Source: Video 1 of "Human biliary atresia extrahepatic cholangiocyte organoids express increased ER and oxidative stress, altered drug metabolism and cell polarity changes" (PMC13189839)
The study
The authors grow organoids from cholangiocytes (bile duct lining cells) of the human extrahepatic bile duct, taken from infants with biliary atresia (BA) or from non-BA controls having a liver transplant for metabolic conditions, and compare gene expression, epithelial organisation and stress responses.

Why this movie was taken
It is a live rhodamine efflux assay, used to assess permeability of the organoid cell layer. Organoids in Matrigel were treated with 20 µM Rhodamine 123, a fluorescent dye, for 30 min, washed three times, then imaged on a confocal microscope (25x water objective, 37 °C, 5% CO2). Left panel: Control organoid; right panel: BA organoid. Greyscale is presumably Rhodamine 123 fluorescence (brighter means more dye). The methods give one image every 5 min for 4 h; no clock is printed, and whether the movie covers exactly this period is unsure. Each panel has a scale bar of unstated length.

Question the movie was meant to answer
How does the dye signal in and around the organoid change over time after washing, and does this differ between control and BA?

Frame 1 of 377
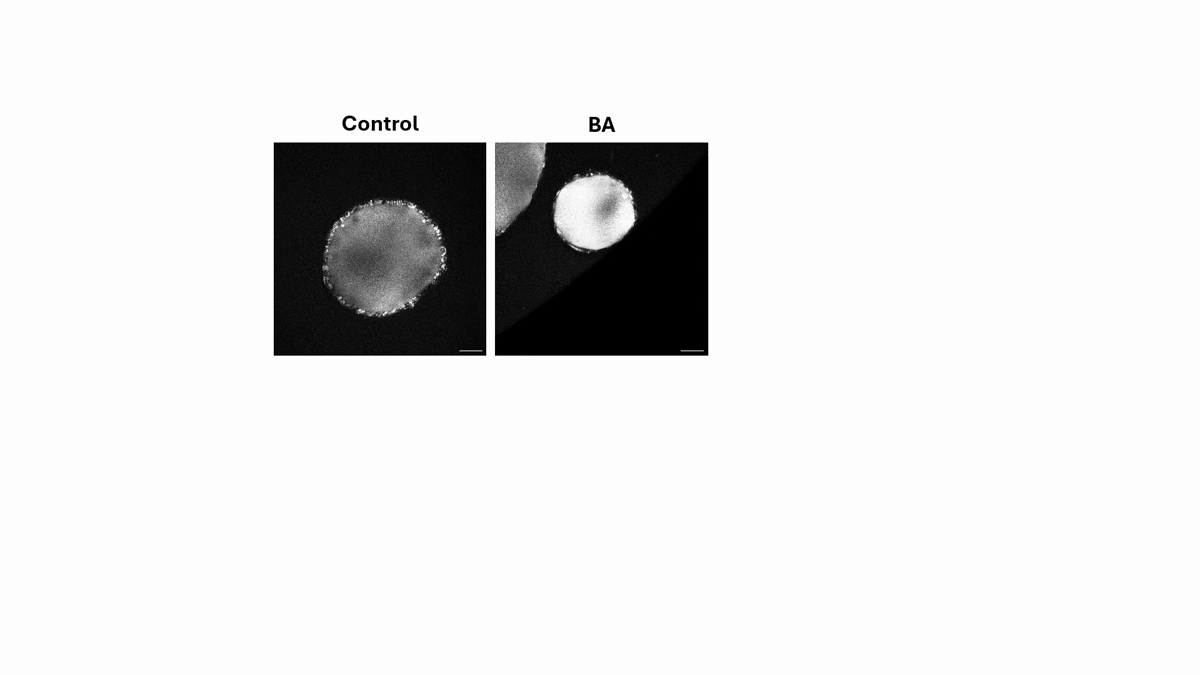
Cholangiocytes of the human extrahepatic bile duct have built hollow organoids here, each a thin epithelial shell around a closed lumen and embedded in Matrigel. In such organoids the apical faces usually point inward, and tight junctions seal the gaps between cells. Rhodamine 123 is a lipophilic cation that enters cells and collects in mitochondria. In other cholangiocyte work, the apical pump MDR1 (P-glycoprotein) exports it into the lumen, where intact junctions should hold it. After washing, the assay asks how long the dye stays there; loss would suggest a leaky epithelium, although bleaching or transport back across the cells could also lower the signal.

At the start, both epithelia have already delivered dye to the lumen and are holding it against a nearly dark matrix, so neither shows gross leakage. Bright puncta stud the thin wall, most clearly in the control, probably dye in mitochondria or vesicles of the cholangiocytes. The smaller BA organoid has a much brighter, near-saturated lumen, yet its larger BA neighbour is about as dim as the control. Starting load therefore varies within BA, perhaps with lumen volume or pump activity, and brightness now cannot rank barrier quality. The darker patches within the lumens are unexplained, possibly uneven mixing or out-of-plane material.

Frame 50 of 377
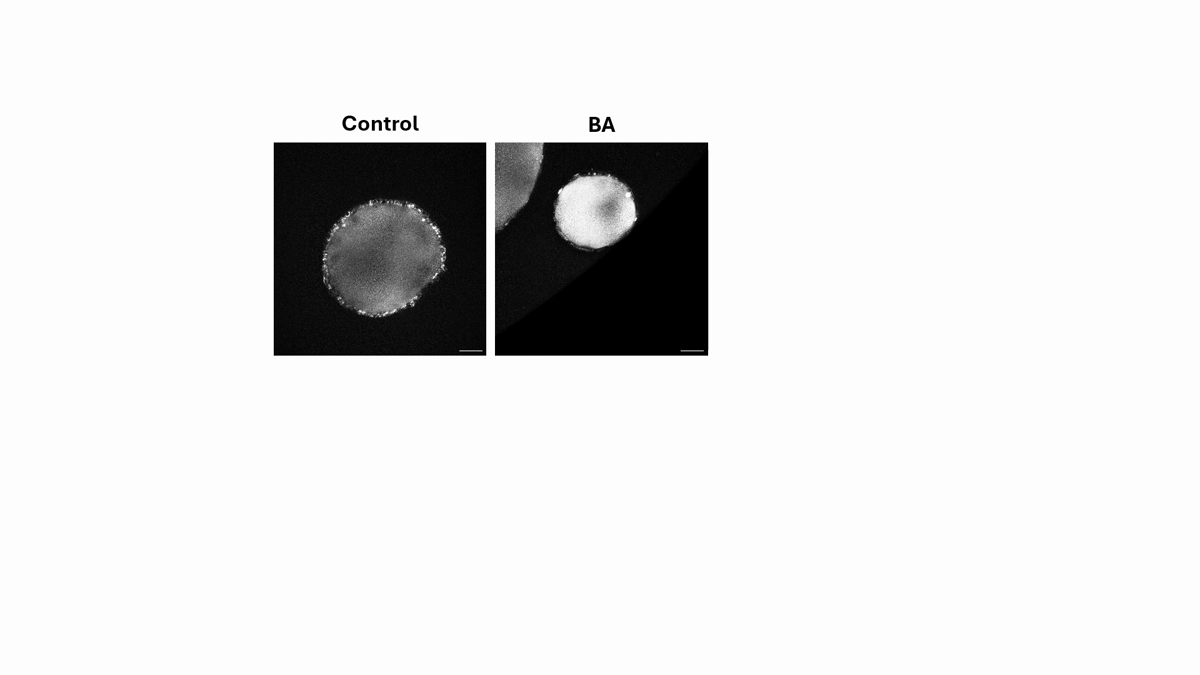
All three organoids are still holding most of their luminal dye, with the first sign of a slow decline. The control lumen dims by about 12% and the larger BA neighbour by about as much, while wall puncta fade less, so modest loss of luminal dye fits better than loss of focus, though cells could replenish their puncta and slight bleaching could add to it. The smaller BA lumen drops only a few percent, but it is near saturation, which could hide a similar loss. The matrix is faintly brighter beside this organoid at first and then fades, probably residual or slowly leaked dye diffusing away, so this excludes only a gross breach.

In the BA wall, one punctum stands out more brightly, perhaps dye concentrating in a vesicle or a dying cell, or a spot moving into focus. The larger BA neighbour's edge draws back slightly while its surroundings stay in place, which fits mild shrinkage better than drift.

The luminal dark patches persist in place. Free dye should mix across a lumen within minutes, so my uneven-mixing idea looks unlikely; dye-excluding material or shading by overlying tissue fits better.

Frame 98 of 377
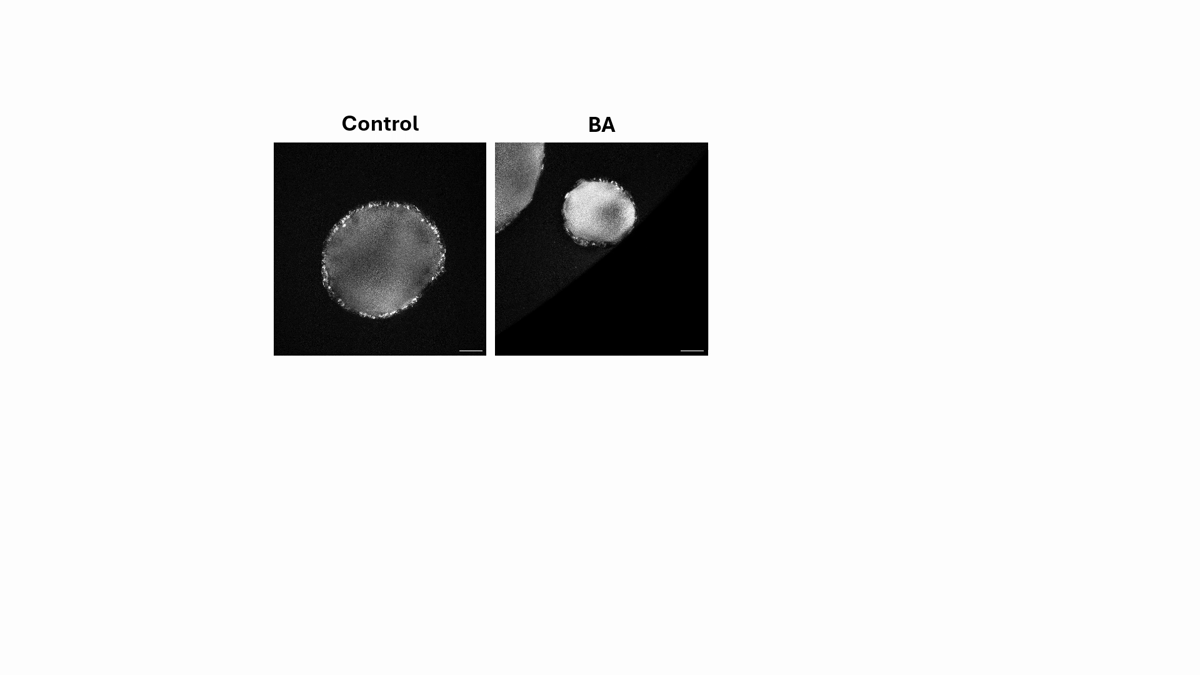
The smaller BA organoid abruptly deflates and spills luminal dye, after holding nearly steady for most of this interval. Between two consecutive images its outline contracts by a fifth in area and its lumen dims by about 13%. In the same step the matrix next to it brightens, by nearly half on the flank beside the edge of the imaged field and fading with distance, while the control's matrix does not change. The organoid itself is dimmer, so stray light cannot explain this halo: dye has escaped, probably with fluid through a break in the wall or its junctions near that flank or out of plane. The thicker-looking wall and crowded puncta fit a stretched epithelium recoiling as luminal pressure drops. Outflow alone should not lower dye concentration, so the dimming suggests exchange with outside fluid or less dye depth above and below the plane. In other work, small epithelial organoids swell, rupture and deflate without disease (PMC7903752).

The larger BA neighbour's edge jumps outward in the same step, while matrix specks farther off stay put, so the matrix between the two probably pulls it or releases it as the smaller one shrinks. The control and this neighbour keep their dye, so this is one organoid's event, not yet a BA-wide difference. The bright BA wall punctum seen earlier fades well before the collapse, so it did not mark its onset.

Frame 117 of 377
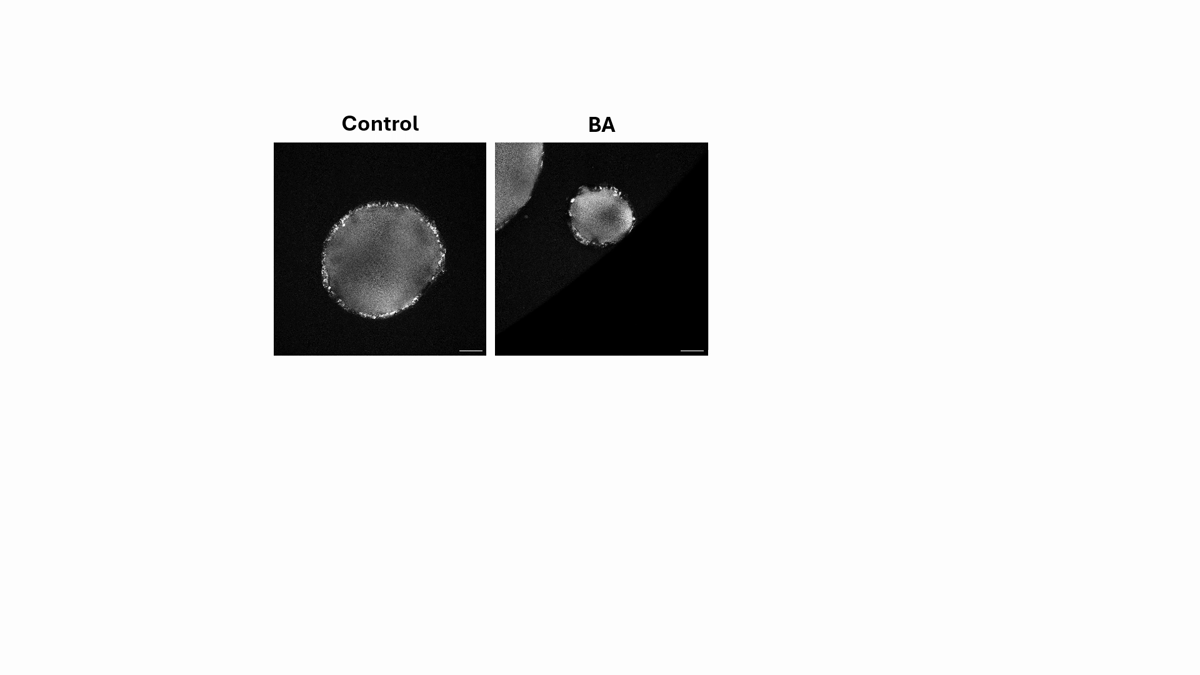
The smaller BA organoid keeps losing luminal dye after its collapse has nearly stopped. Its outline contracts by about another fifth in area, mostly in the first image of the interval, then nearly settles while the lumen keeps dimming, by almost two-fifths, toward the control's level. Meanwhile the halo in the matrix shrinks to about a quarter of its first strength. Free dye should spread over this distance quickly, so a halo fading over several images suggests the organoid is still feeding it, ever more weakly, though slow diffusion or binding in the matrix could also prolong it. This suggests two phases: pressure-driven outflow as the wall recoils, then dye exchanging with outside fluid through a path that stays open for a while, which weakens a purely momentary break. The halo remains strongest on the flank beside the field edge, but the opening itself is not seen.

The cholangiocyte wall gathers into a thicker, uneven rim, with a small outward bulge near the larger neighbour and a notch on the opposite side, probably buckling as the lumen shrinks. Many wall puncta stay bright, so wholesale loss of dye-holding cells is unlikely, though this does not prove viability.

The control barely changes, arguing against general bleaching, and the larger BA neighbour holds its dye while its displaced edge relaxes partly back. This still points to one organoid's failure.

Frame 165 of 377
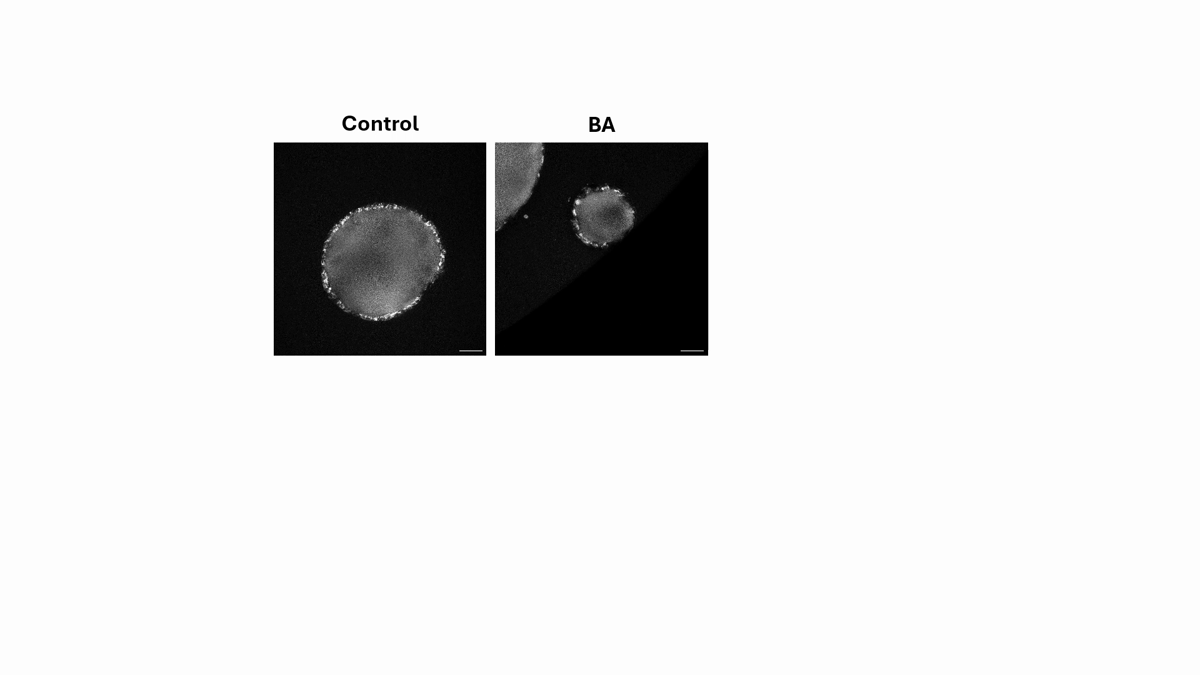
The smaller BA organoid goes on losing luminal dye at almost constant size, which separates dye loss from deflation more clearly. Its lumen dims mainly in the first half of the interval, then changes little, ending near or slightly below the control's level, while its outline shrinks only slightly, mainly on the side facing the larger neighbour. A decelerating loss fits dye running down its gradient through a leaky wall. Yet the lumen stays well above the matrix, so a wide-open hole is unlikely: the path I thought remained open may be narrow or partly resealed, or cells may still be pumping dye inward, or luminal material may bind it.

The cholangiocytes keep their bright puncta, so the lumen loses signal faster than the wall. A few specks now sit just outside the retracted rim, possibly shed cells or fragments. A spot in the matrix also brightens, hinting at a small focal shift.

The control and the larger BA neighbour retain shape and most dye, with at most slight dimming.

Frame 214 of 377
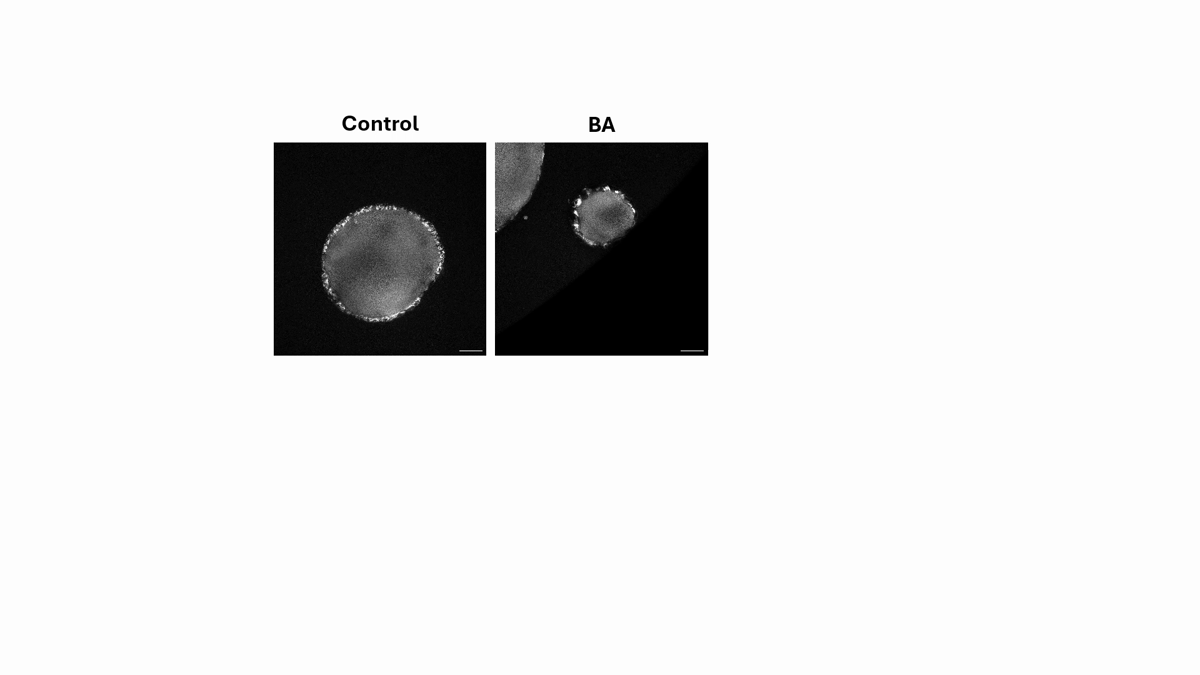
The smaller BA organoid has stopped losing dye, and its lumen now brightens by about a tenth at almost constant size. Matrix and control do not brighten with it, so this small gain suggests that dye is entering the lumen again, probably pumped in by cholangiocytes from their own stores. A freely open leak becomes unlikely: the cells have probably resealed the path, as other epithelia can after a rupture, or inward pumping outweighs a small residual leak. Dye bound to luminal material would explain stability but not a rise; a small focal shift could. There is no re-inflation, so restored fluid secretion against a tight barrier is not shown.

The wall changes too: cholangiocyte puncta gradually become brighter and coarser, especially toward the larger neighbour, with dark gaps between them. As the recoiled cells become more compact, their mitochondria or vesicles may cluster, or the cells may be recapturing dye; stress or blebbing is also possible, as is a small focal shift.

The control changes little, though a small dye-bearing spot begins to show, faintly and unsteadily, just inside its wall. The larger BA neighbour keeps its luminal dye while its wall puncta look slightly weaker, so the brightening is not shared.

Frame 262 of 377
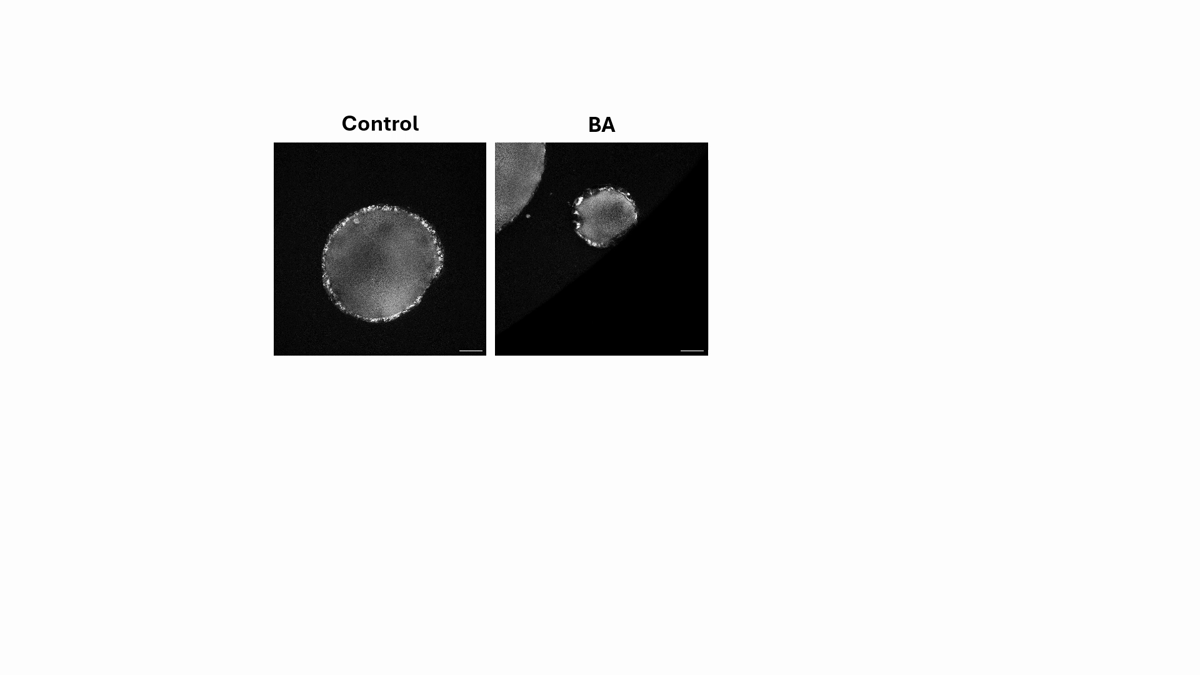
The smaller BA organoid keeps its remaining luminal dye, but the rise seen before has nearly levelled off, with only about 2% added over this interval. Gain and loss of dye are therefore close to balance, as expected if a resealed or slightly leaky wall is matched by slow inward pumping. Its outline is at most slightly larger, and it shifts together with its neighbour and a matrix speck, so re-inflation is still not shown.

The cholangiocyte wall goes on remodelling instead. The lumen becomes more angular, pushing between two bright clusters on the side facing the neighbour, while a dark band separates it from the outer puncta along another stretch. Probably the recoiled cells are thickening or folding there; loosening or blebbing is also possible.

In the control, the faint inner spot becomes a distinct, rounded, dye-bearing body just inside the wall and persists, perhaps a cell shed into the lumen, an infolding, or material entering the focal plane. The surrounding lumen keeps its dye, so this is no sign of barrier failure. The larger BA neighbour also holds its dye.

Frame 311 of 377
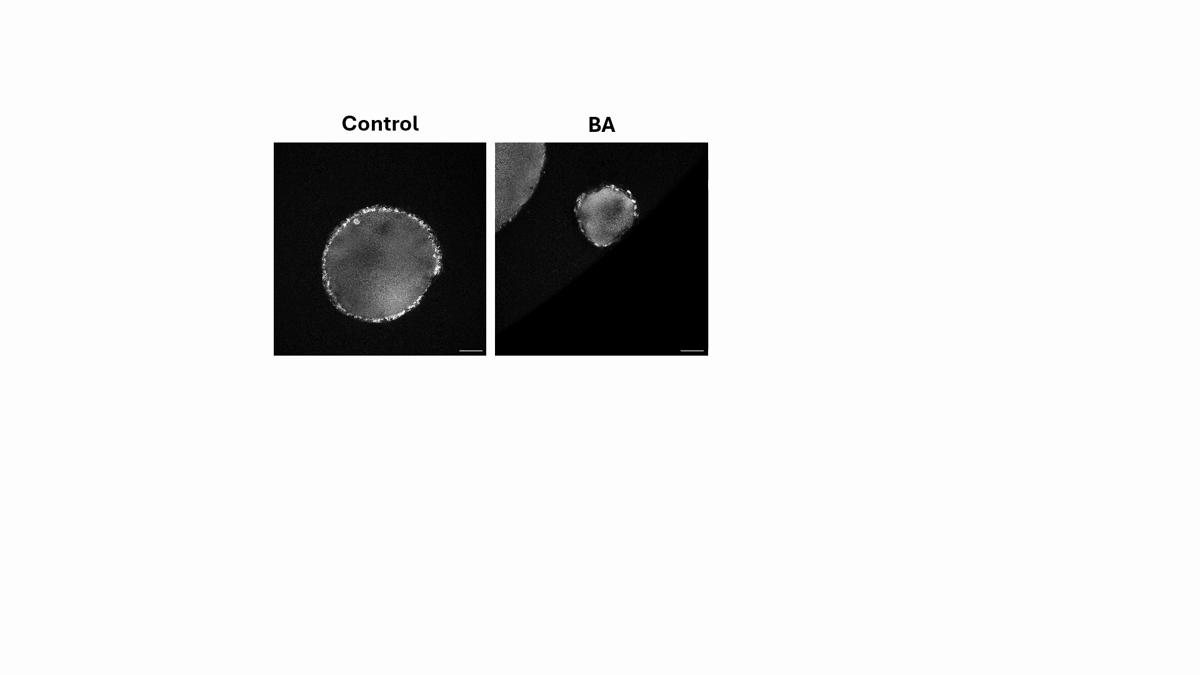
The smaller BA organoid still holds its remaining luminal dye, so the collapsed epithelium is keeping a working balance between leak and retention. Its lumen stays about as bright as before and does not clearly re-expand. This still fits a resealed wall, inward pumping or dye bound to luminal material.

Its cholangiocyte rim looks rearranged. The large bright clusters facing the neighbour give way gradually to smaller puncta, the pocket between them fills in, and the lumen tapers at the opposite end, while puncta on the far side stay coarse. The cells may be redistributing dye or smoothing their buckled wall. However, the matrix speck also fades away, so the focal plane has probably shifted, and some of the folding I described earlier may only be a different slice through the wall.

The larger BA neighbour dims by about 15% without losing size. A slow loss of dye is possible, but with the speck fading nearby, a change of focal plane is at least as likely. The control dims only by a few percent and keeps its rounded inner body, which stays near the wall rather than drifting, favouring an attached cell or infolding. A stretch of its wall dents slightly inward with crowded bright puncta, perhaps local cell packing.

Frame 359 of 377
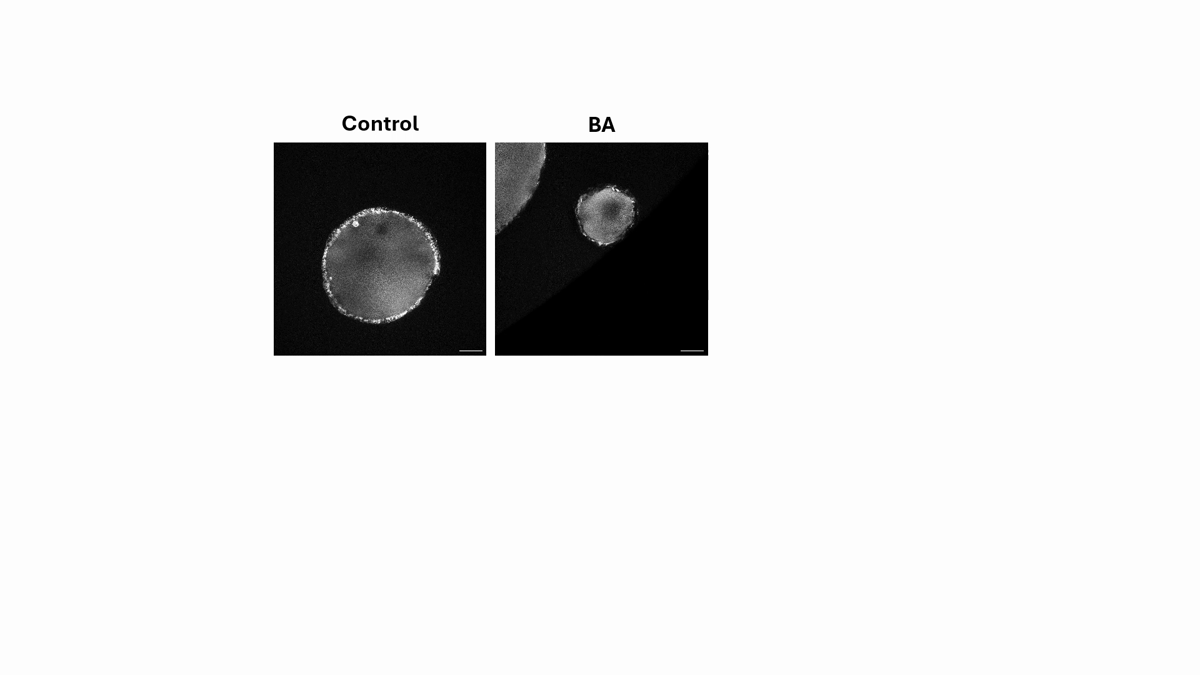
The collapsed BA organoid keeps its remaining dye to near the end of the movie, so its epithelium still balances leak and retention rather than emptying. Its lumen stays about as bright and barely changes in size, but its tapered end gradually rounds off. A smoother outline fits the wall relaxing out of its buckles, though there is no re-inflation.

The coarse puncta on the side away from the neighbour gradually weaken and break into finer ones, and a dark band there separates the lumen from the outermost puncta. This band probably marks thickened, dye-poor cytoplasm between the lumen and dye-holding organelles, though cell loosening or a focal shift could look similar. The lost coarse puncta weaken my idea of lasting organelle clustering.

In the control, dye gathers in the cells instead: the wall becomes brighter and more continuous, and the rounded body beside it brightens strongly without moving away, which supports attachment. The lumen does not dim to match, so a thicker or different slice of wall could contribute. The larger BA neighbour brightens part of the way back, so its recent dimming was at least partly reversible, as a focal shift would be. The only large loss therefore still belongs to one BA organoid, which cannot establish a general BA barrier defect.

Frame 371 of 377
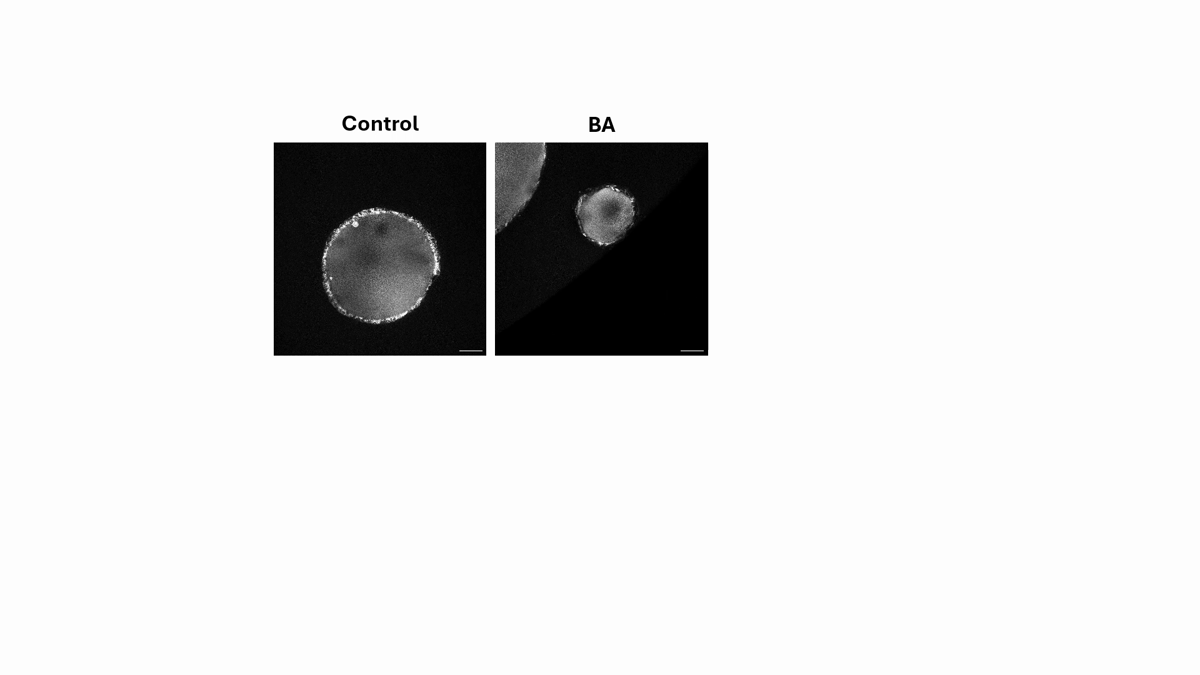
The collapsed BA organoid does not visibly change: it keeps its size and remaining luminal dye, so its cholangiocytes still maintain the plateau reached after the collapse. Wall puncta shift only slightly, with the outermost ones on the side away from the neighbour a little fainter, which could be organelles moving or a small change in the slice through the wall.

A lumen this small, still far brighter than the matrix so long after the loss stopped, argues against a freely open hole. Steady brightness alone cannot separate a resealed wall from pumping that offsets a small leak, or from bound dye. The stable outline also gives no sign that fluid secretion is re-inflating the lumen.

The control, with its rounded body still beside the wall, and the larger BA neighbour also hold their dye. The movie therefore shows one BA epithelium failing and then stabilising, while another BA organoid retains dye much as the control does.

